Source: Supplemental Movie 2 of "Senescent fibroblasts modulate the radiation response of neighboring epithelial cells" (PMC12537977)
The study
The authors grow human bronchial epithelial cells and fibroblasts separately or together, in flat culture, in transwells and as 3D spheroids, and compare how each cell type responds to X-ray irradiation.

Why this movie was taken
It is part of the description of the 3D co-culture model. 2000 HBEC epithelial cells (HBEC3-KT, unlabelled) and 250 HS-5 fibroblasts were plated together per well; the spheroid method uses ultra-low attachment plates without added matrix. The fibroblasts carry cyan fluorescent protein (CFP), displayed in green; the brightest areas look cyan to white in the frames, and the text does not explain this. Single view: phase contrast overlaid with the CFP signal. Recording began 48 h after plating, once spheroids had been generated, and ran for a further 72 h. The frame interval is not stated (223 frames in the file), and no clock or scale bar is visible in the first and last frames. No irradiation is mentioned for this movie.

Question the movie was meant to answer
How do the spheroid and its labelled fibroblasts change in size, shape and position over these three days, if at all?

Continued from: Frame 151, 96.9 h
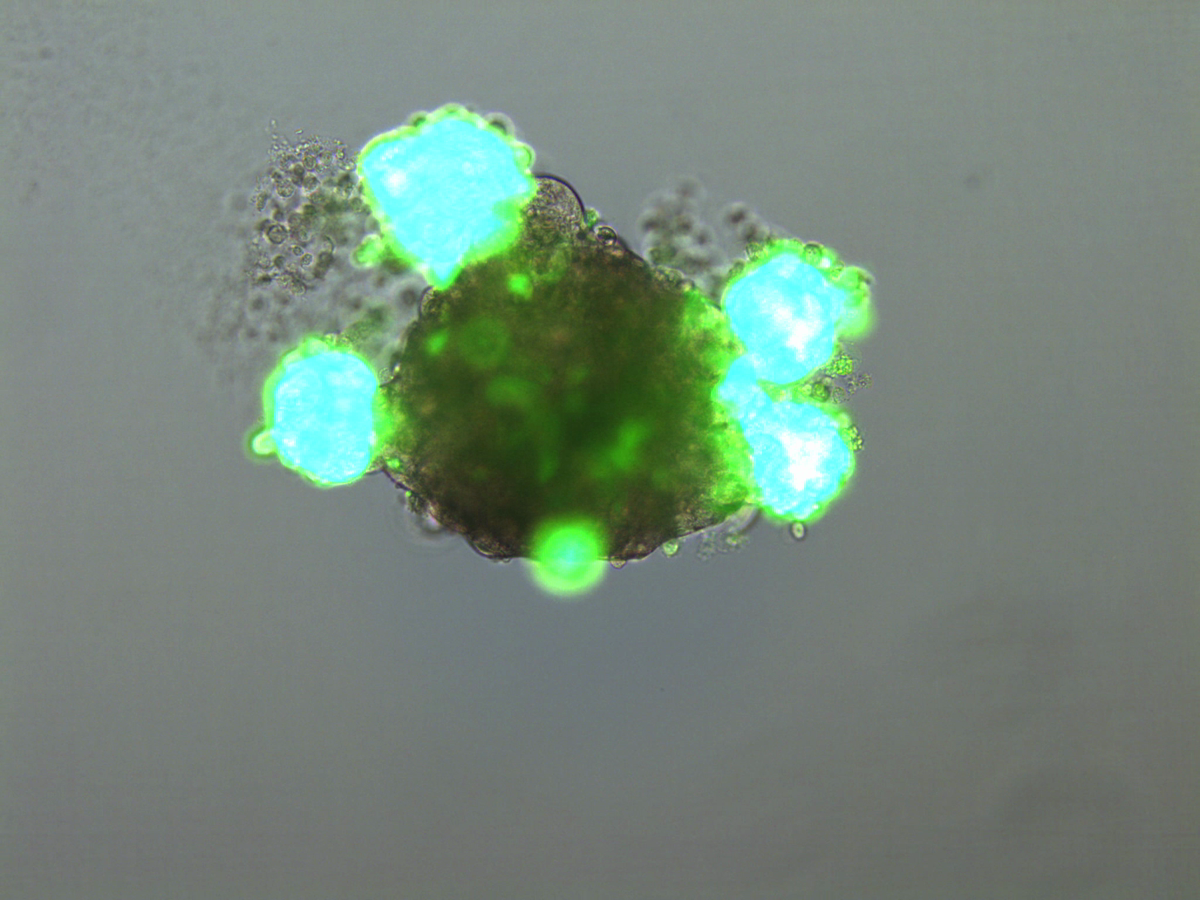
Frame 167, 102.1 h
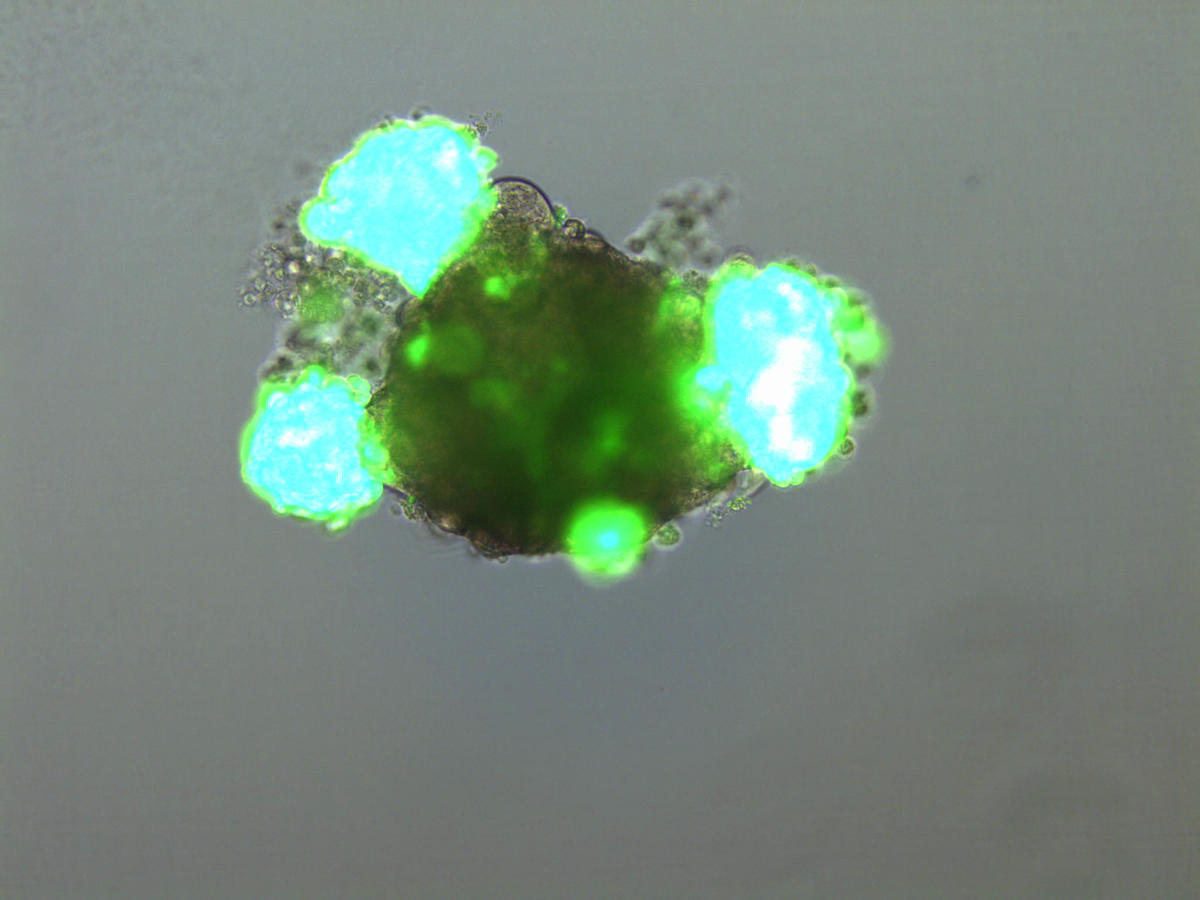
The two fibroblast clumps flanking the gap have now fused into one mass. Their neck thickened while the outer cleft stayed clear until about 98.5 h. The cleft then closed, separate outlines disappeared by about 101 h, and by 102.1 h the pair forms a single oval, roughly a fifth shorter end to end. This fits fibroblast cohesion and cortical contraction minimizing exposed surface. The earlier failures therefore probably reflect thin links rather than any incompatibility between clumps. A dim CFP-positive body remains on the outer side, so incorporation is incomplete.

The largest clump behaves differently: after 101.1 h it extends a blunt lobe into the neighbouring loose cells, by active protrusion or pulling on them. A weak CFP-positive body now sits among those cells, perhaps shed from the clump opposite the gap.

The far-rim body moved along the epithelium mainly after 99.5 h, now with the spheroid's turning but well ahead of the deeper CFP-positive cells, which turned only a few degrees. Its movement is thus partly independent. The dome persisted and core size barely changed.

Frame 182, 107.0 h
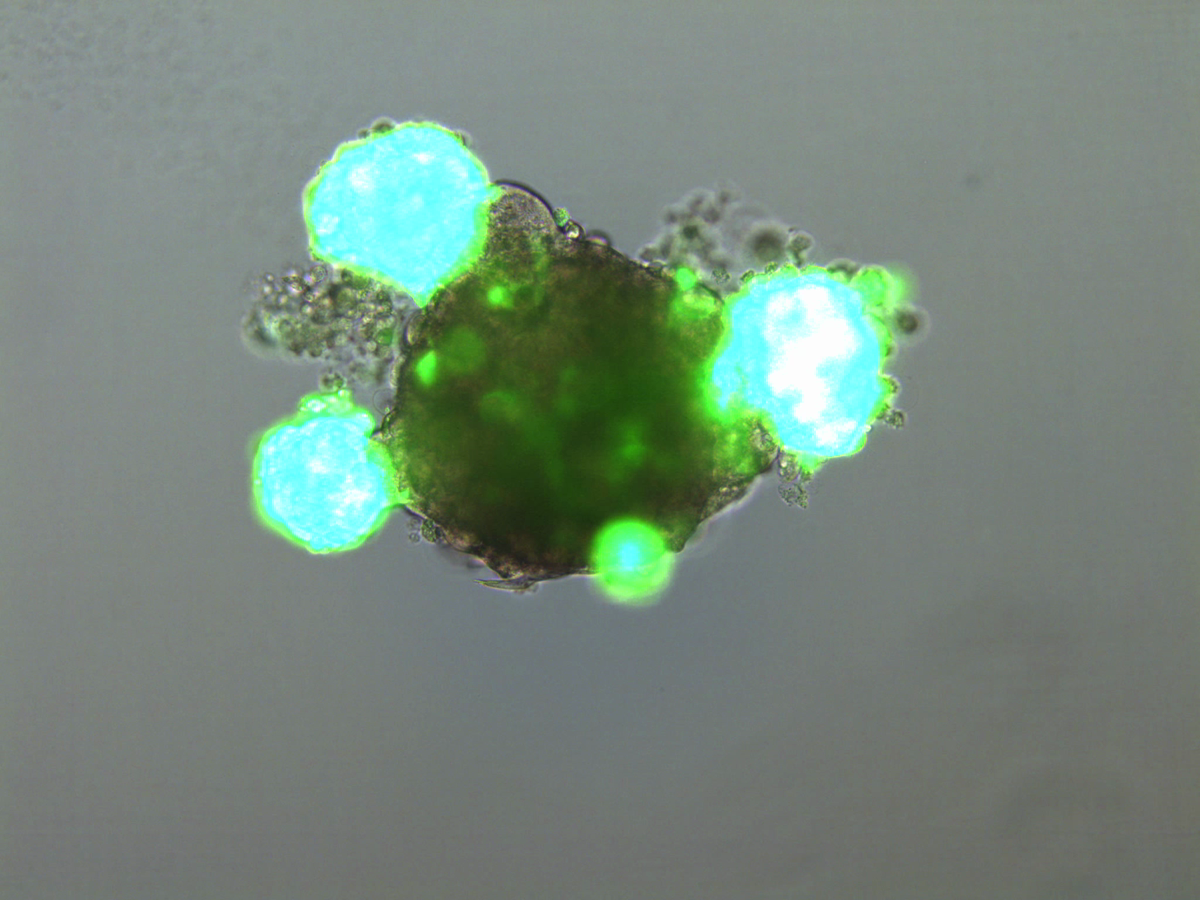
The fibroblast clumps are rounding up, so cohesion and cortical tension now dominate over protrusion. The largest clump withdrew the blunt lobe it had pushed into the loose cells, mainly by 103.7 h, and was a smooth, near-round mass by 104.7 h, keeping only a tapered foot on the epithelium. The reach was therefore another short-lived protrusion. The fused gap-side clump also shortened and widened, mostly by 104.7 h, as expected if its cells are still rearranging after fusion; the dim CFP-positive body on its outer side remains unincorporated.

The clump opposite the gap became smoother, but from 103.7 h small rounded CFP-positive cells persist on its side facing the loose cells. The weak CFP-positive body seen there at 102.1 h was gone by 102.7 h; it may have rejoined this clump or left the focal plane.

Deeper CFP-positive cells shifted only slightly, so turning has nearly paused. The epithelial edge beside the far-rim body became more ragged, with a thin sliver projecting by 107.0 h, perhaps a peeling surface layer. The dome has flattened into a broad, smooth shoulder between the largest clump and the core, as if its cells are merging with the core epithelium. Core size changed little.

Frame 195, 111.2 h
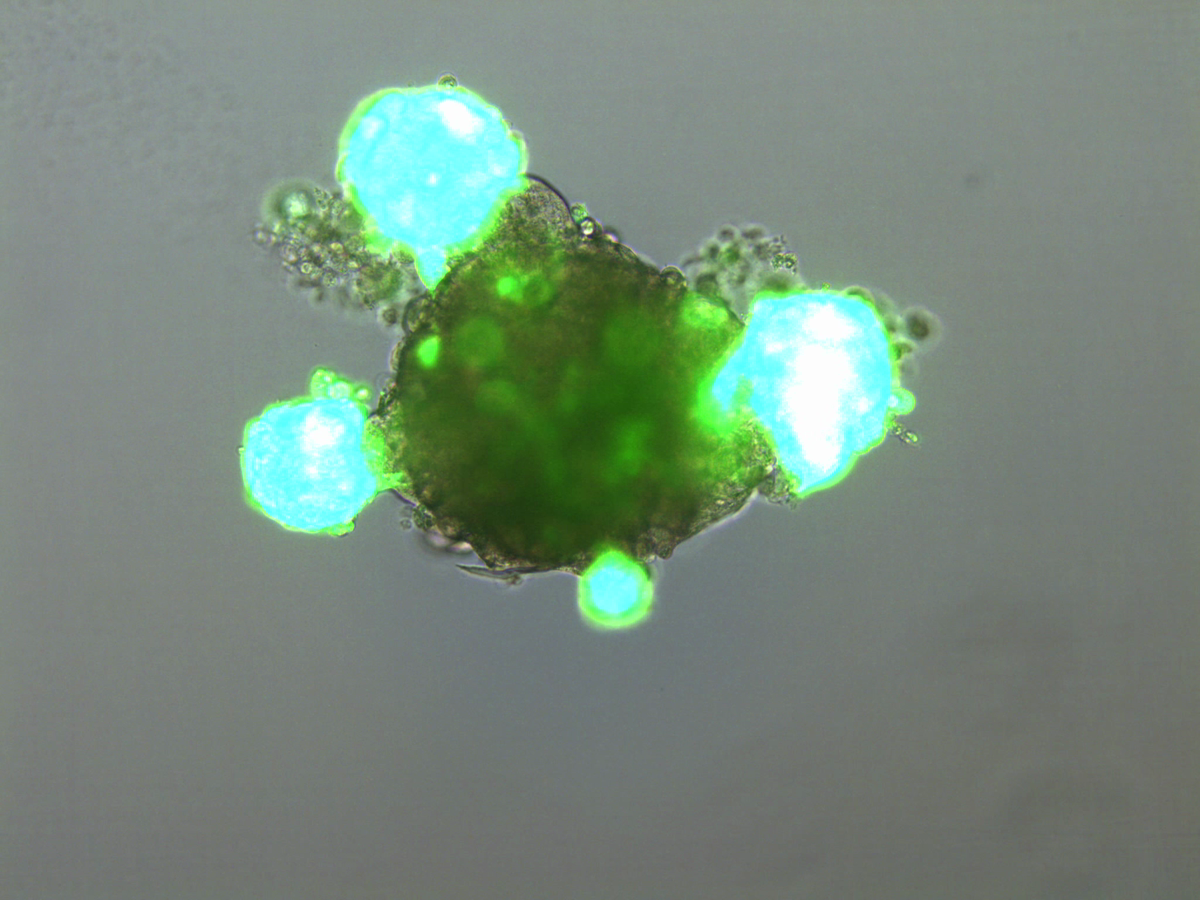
The fibroblasts keep retreating from the epithelium onto narrower attachments, as partial sorting predicts. The largest clump moved outward and its tapered foot was drawn into a distinct neck by 109.9 h, still anchored to the core at 111.2 h. Cohesion and cortical tension probably outweigh adhesion to epithelium there. The far-rim body overlapped the core more from 108.3 h, then between 110.9 and 111.2 h appeared almost wholly beyond the edge as a sharper, rounded knob. It came into focus in the same step, so it may have swung up or out in depth rather than crawled away.

The fused gap-side clump lost the separate dim CFP-positive body on its outer side by 108.3 h, through absorption or movement out of view. It then became more angular, and rounded CFP-positive cells appeared farther along its outer edge from 109.2 h, so it is still rearranging.

Some loose cells beside the largest clump carry weak CFP, perhaps shed or dying fibroblasts. Their extra brightness at 111.2 h is not evidence of change, because CFP over the whole core rose in the same single step.

Turning resumed after about 108 h in the reverse direction, carrying the deeper CFP-positive cells about five degrees. The shoulder beside the largest clump, the epithelial sliver and core size changed little.

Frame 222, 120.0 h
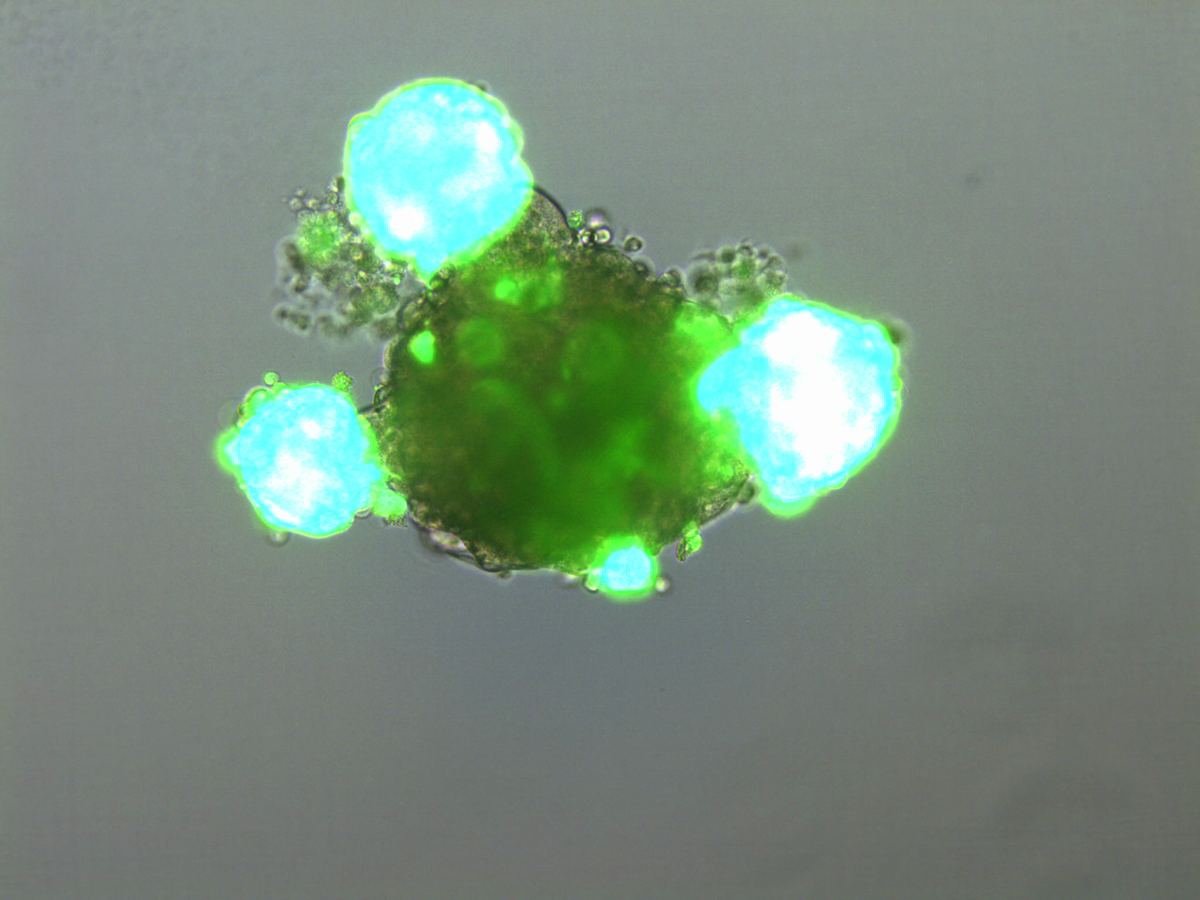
The fibroblasts partly reverse their retreat from the epithelium, so I was wrong to treat the narrowing attachments as a steady trend. The far-rim body moved back toward the core, extended a foot along its edge by 118.4 h, and by 120.0 h sat lower on a broader CFP-positive base. The largest clump's neck shortened, mainly after 117.1 h, seating it closer to the epithelium. Spreading adhesion or traction probably drove both, though tilting could contribute.

The clumps also keep enlarging: the one opposite the gap covers about 15% more area than at 111.2 h, without fusing with another. Growth by division is the likeliest source. That clump pushed out a small lobe by 115.8 h that persisted, and rounded cells kept changing places along its edge. The fused gap-side clump rounded by about 117 h, then gained a dim lower lobe. A small CFP-positive body appeared on the epithelial edge between it and the far-rim body from about 115 h.

The CFP haze over the core and loose cells stayed high, but spillover from brighter clumps and imaging changes prevent me from reading it as invasion or shedding.

The spheroid rocked forward several degrees until about 116 h, then back. The epithelial sliver disappeared, while the unlabelled shoulder, deeper CFP-positive pattern and core size changed little. Over three days, fibroblasts merged into fewer, larger clumps at the rim of a size-stable epithelial core: partial sorting, with attachments still remodelling.

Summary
The system is a partially sorted co-culture. HBEC3-KT epithelial cells, unlabelled, had formed a dense core by 48 h, while CFP-positive HS-5 fibroblasts mostly gathered in separate rim clumps. In a companion spheroid filmed from plating, fibroblasts started scattered and collected into such clumps within about 20 h. Fibroblast cohesion and cortical contraction probably keep the clumps compact, and adhesion to epithelium keeps them attached.

From 48 to 56 h, the clumps rounded, captured outlying cells and began to merge. Between 58 and 90 h, thin fibroblast bridges across one gap repeatedly formed and failed, one transferring cells between clumps. A broader link formed by 93 h, thickened by 96 h, and fused the pair into one mass by about 101 h. Clumps enlarged throughout, became rounder, and their attachments narrowed and partly rewidened through 120 h.

Core and clumps rocked together, about 25–30 degrees one way by 59 h, about 20 degrees back by 72 h, and roughly as far forward again by 108 h in stages. This shows mechanical coupling but not steady, self-driven rotation; some clumps also slid or crawled. Scattered CFP-positive cells stayed over the core throughout; widefield imaging cannot place them in depth.

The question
The movie answers it partly. The core keeps nearly the same size, its radius falling only about 4% between 51 and 120 h, though its edge becomes rougher and it grows markedly more opaque. The fibroblasts change most: irregular patches at 48.0 h become four large clumps and a small body by 65.6 h, then three large clumps and the small body by 120.0 h, after the linked pair seen at 96.9 h fused. Their total projected area rises by about 45% from 65.6 to 120.0 h. They remain at the rim, projecting beyond it, so the whole spheroid becomes more lobed. Position within the core, volume and cell number remain unresolved in one projected view without a scale bar. The companion spheroid shows the same rim clumps, but two cannot show how typical this is.

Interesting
1. The clump opposite the gap doubled its projected area from 65.6 to 120.0 h without fusing with another large clump, while the core did not grow. Fibroblasts probably proliferate while epithelial growth and loss balance or stall. Confidence is moderate: recruitment, flattening and CFP saturation could contribute. EdU or Ki67 with cell-type markers, plus 3D volumes, would test this and the core's darkening.

2. A captured ball of unlabelled cells slid round the largest clump from about 61 to 67 h, and a dome of granular cells then emerged where it reached the core, flattening into a shoulder by 107 h. Epithelial cells may thus sort back through a fibroblast clump. Confidence is moderate, because CFP hid part of the route. An epithelial label would settle it.

3. Rim placement is not automatic. Tumour-associated fibroblasts mixed with cancer cells from the outset went to the core or stayed mixed, never forming a rim [PMC13684131]. Here the epithelium may be the more cohesive partner, or outside clumps may be trapped before they can engulf or enter it. Comparing tissue surface tensions and varying plating order would separate these.

4. Thin bridges failed, but the broader link against the epithelium fused. Epithelial support or link width may decide whether fibroblast contacts survive tension. Confidence is low, with one successful fusion. Many paired clumps, with and without epithelium, could be followed under myosin inhibition or cadherin-11 or N-cadherin blockade, after checking which cadherins HS-5 expresses.

